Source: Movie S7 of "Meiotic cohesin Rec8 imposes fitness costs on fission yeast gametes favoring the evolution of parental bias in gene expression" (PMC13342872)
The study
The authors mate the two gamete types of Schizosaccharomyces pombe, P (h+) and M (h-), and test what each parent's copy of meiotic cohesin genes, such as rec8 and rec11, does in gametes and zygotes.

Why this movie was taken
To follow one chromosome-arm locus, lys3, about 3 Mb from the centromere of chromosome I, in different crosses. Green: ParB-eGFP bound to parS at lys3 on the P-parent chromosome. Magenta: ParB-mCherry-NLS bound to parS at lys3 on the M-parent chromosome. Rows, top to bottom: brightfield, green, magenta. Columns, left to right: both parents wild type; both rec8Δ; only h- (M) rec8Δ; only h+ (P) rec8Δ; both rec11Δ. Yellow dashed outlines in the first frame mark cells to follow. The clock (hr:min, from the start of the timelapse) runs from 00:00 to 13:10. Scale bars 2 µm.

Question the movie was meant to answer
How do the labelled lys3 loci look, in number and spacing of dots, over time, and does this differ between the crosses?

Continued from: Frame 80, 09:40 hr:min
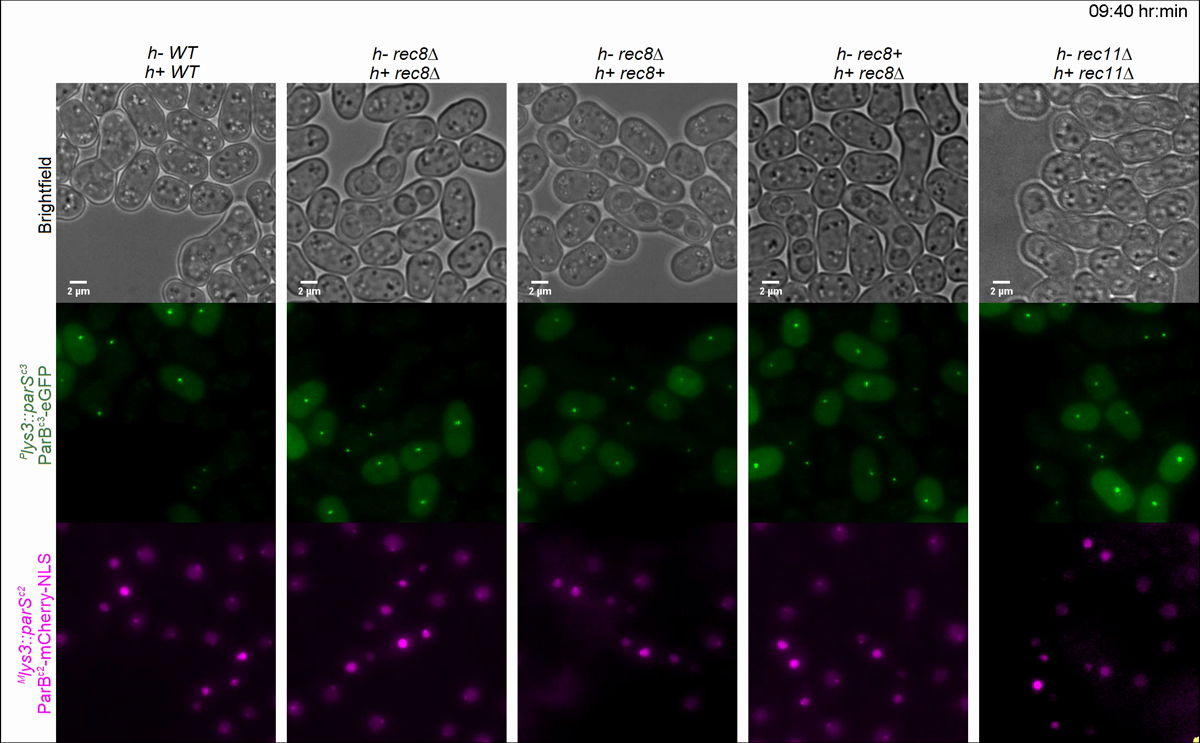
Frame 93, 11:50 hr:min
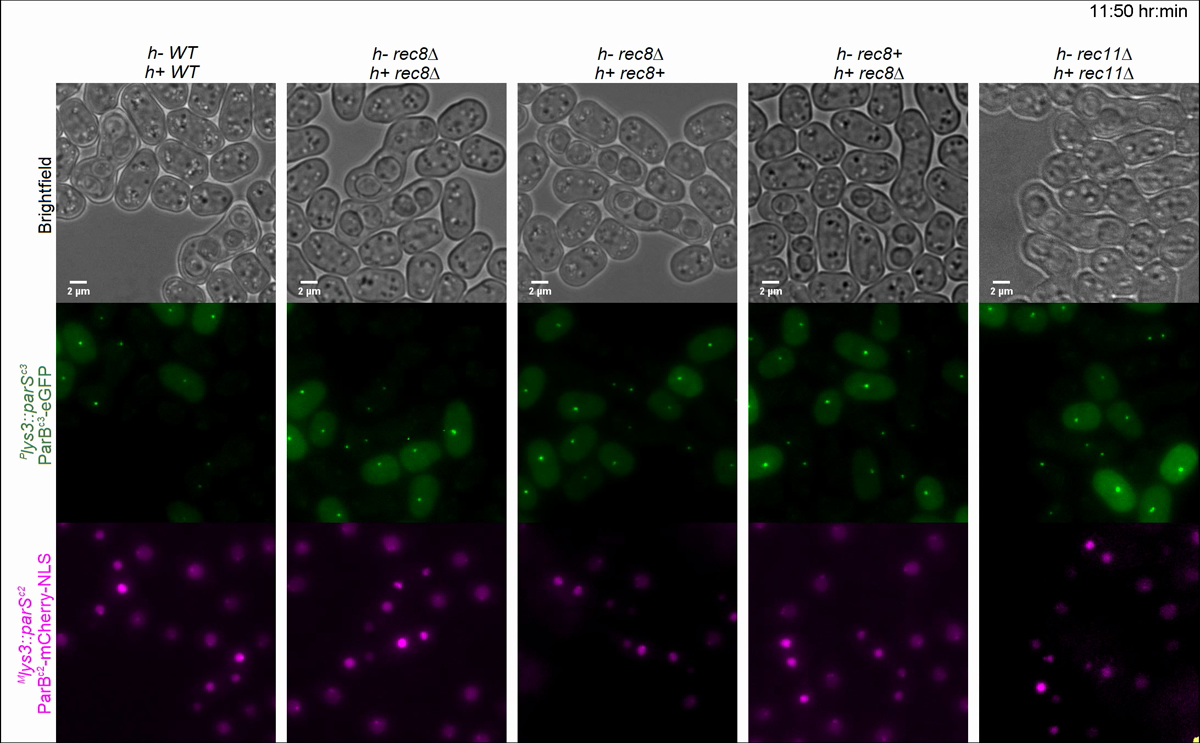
The wild-type zygotes are now packaging their meiotic products into spores, reaching the stage the mutants reached earlier. Faint rings appear in the zygote that divided first by about 10:30 and in the other by about 11:00, roughly one and a half hours after their nuclei re-formed, and both hold clear, walled spores at 11:50. Forespore membranes, known to grow from the meiosis II spindle poles, have presumably closed around the nuclei, and wall is being laid down.

Segregation itself is over in these cells. The two P-derived lys3 dots hold their spacing, about 7.5 µm in one wild-type zygote and 3 µm in the other, each on or beside a different nucleus. The ParB-mCherry-NLS nuclei differ in brightness, but this does not simply report the M copy. In the zygote whose sisters stayed together at meiosis I, the two nuclei without a P dot should both carry M lys3, yet one is bright and the other dim. Nuclear size, import or depth probably contributes.

Mutant spores become better defined in the M-only, P-only and double rec8Δ zygotes, while their dots and unequal nuclei scarcely move, so any missegregation is now fixed; viability and ploidy remain unknown. Outside the outlined pairs, a late P-only rec8Δ zygote reaches meiosis I at 11:10. Its P dot is single before division, and afterwards one dot lies toward each of the two separating nuclei.

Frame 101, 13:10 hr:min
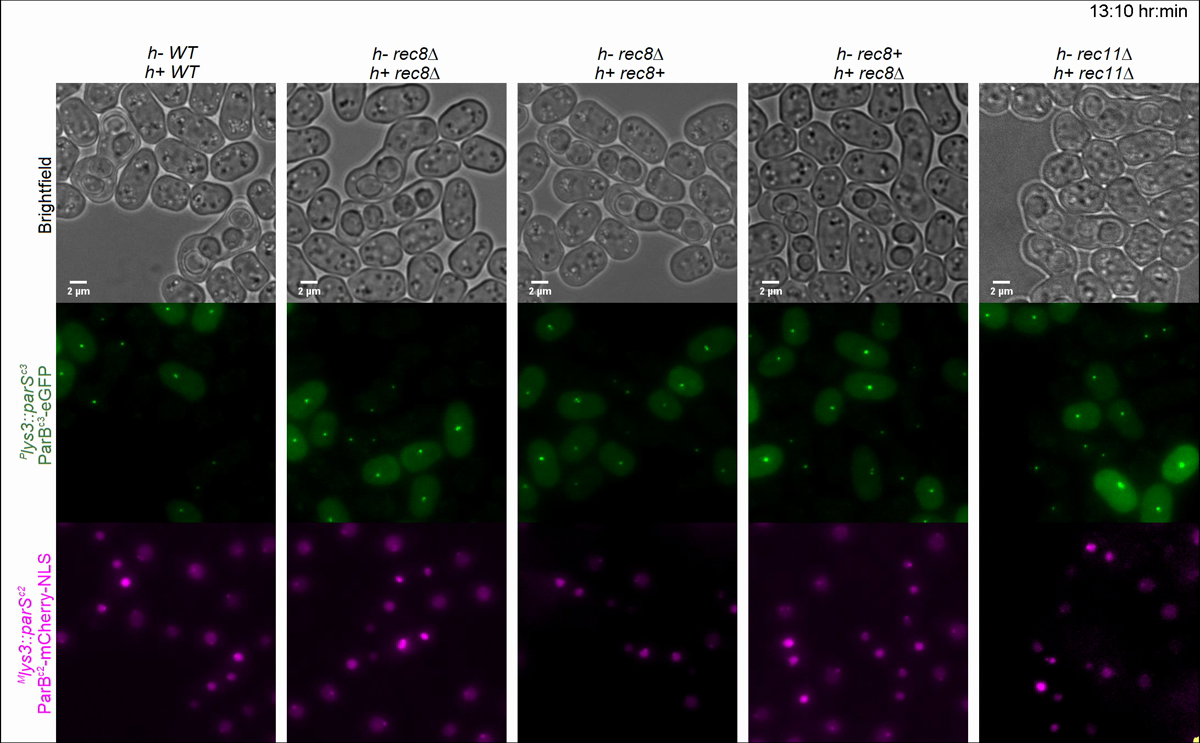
A late zygote in the P-only rec8Δ cross, outside the outlined pairs, now goes through meiosis II, while the followed zygotes only mature their spores. It entered this interval with two well-separated ParB-mCherry-NLS nuclei, the products of its first division at 11:10, each with a faint P lys3 dot nearby. Its mCherry signal spreads through the cell at 12:00, and by 12:10 compact nuclei lie along it, about four in all, and persist to the end. This two-to-four sequence again places the dispersal at anaphase II, when the nuclear barrier is known to become leaky before import resumes. Its two P dots remain about 7 µm apart, so its sisters had already parted at meiosis I, as in both followed P-only zygotes. Having rec8+ only from M therefore allows both divisions, but one arm locus cannot show whether the chromosomes segregated correctly. No clear spores have formed in it yet.

Wild-type spores become more sharply outlined, probably as wall material builds up, and their P lys3 dots hold position. Mutant dots and nuclei are equally settled. In this small sample, clear sister splitting before division marks the double rec8Δ and rec11Δ crosses, whereas one parental rec8+ copy leaves the dots nearly as compact as in wild type. P and M loci could be compared only in some frames, too few to rank the crosses for homolog pairing.

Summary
Starved P and M gametes fuse and join their nuclei; the zygote replicates its DNA, divides its nucleus twice and packages the products into spores. Rec8 cohesin, with Rec11 along the arms, normally holds sister chromatids together until they should part. At 00:00 all followed partners are separate. Mutant pairs mix cytoplasm between about 00:30 and 02:00, in all four mutant crosses, and wild-type pairs at about 03:50 and 04:10. Horsetail movement follows, swinging the P lys3 dot 5–6 µm along M-only rec8Δ zygotes (01:50–02:50). Meiosis I falls at 04:00–06:00 in followed mutants and at 07:50 and 08:30 in wild type, about 3.5–4.5 hours after fusion in either, so wild type is late mainly because it mates late. Meiosis II follows within about an hour. Spores show from about 07:20 in mutants and are clear in wild type by 11:50. An unoutlined P-only rec8Δ zygote divides last, at 11:10 and 12:00.

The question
Partly. In wild type, P lys3 is one compact dot through prophase (05:20–08:20 and 05:00–07:40) and becomes two only as the nucleus divides. In undivided prophase nuclei of double rec8Δ zygotes the dot is clearly stretched or double in about a quarter of readable frames, up to 0.7 µm apart; in rec11Δ this reaches a third in one zygote, up to 0.9 µm, but is rare in the other. Either one-sided rec8Δ cross shows only brief elongation of about 0.3 µm, in fewer than one frame in ten. The clear 0.8 µm pair in an M-only zygote (04:10–04:40) comes after meiosis I, as in one wild-type zygote. Full loss of Rec8, and probably of Rec11, thus loosens sister arms, while one parental rec8+ copy keeps most arm cohesion visible at this resolution; a small defect, or a difference between parents, cannot be excluded with two zygotes per cross. The M dot is readable only at times. In one wild-type zygote it lies 1–1.7 µm from the P dot around 05:00–05:30 and mostly within 0.6 µm after 05:50; mutants show similar short distances, so pairing differences remain unanswered.

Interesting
1. ParB-mCherry-NLS floods the zygote and then returns to compact nuclei, always after a visible first division (wild type, 08:40 and 09:20; double rec8Δ, 04:50 and 06:00; P-only rec8Δ, 05:00, 06:40 and 12:00). This is probably the known leakage of nuclei at anaphase II (PMC4735346) and does not need Rec8; I am fairly confident. A nucleoporin, a spindle marker and an inert NLS reporter would test it.

2. Nuclei within one zygote differ severalfold in mCherry brightness, but not simply by which lys3 copy they carry: in the wild-type zygote whose P sisters stayed together at meiosis I, the two nuclei without a P dot are one bright and one dim. Unequal import, size or depth may explain it; confidence is low. An mCherry-NLS without ParB, with Z-stacks and a DNA stain, would separate these.

3. P sisters go to one pole at meiosis I in one wild-type, both double rec8Δ, one M-only and both rec11Δ zygotes, but to opposite poles in the other wild-type, the other M-only and every P-only zygote seen. A crossover between centromere and lys3 can explain the wild-type split; in P-only zygotes sister centromeres may instead part early, as known for rec8Δ (PMC10917647). Confidence is low with so few cells. A centromere marker and a rec12Δ (no recombination-initiating breaks) control would test it.

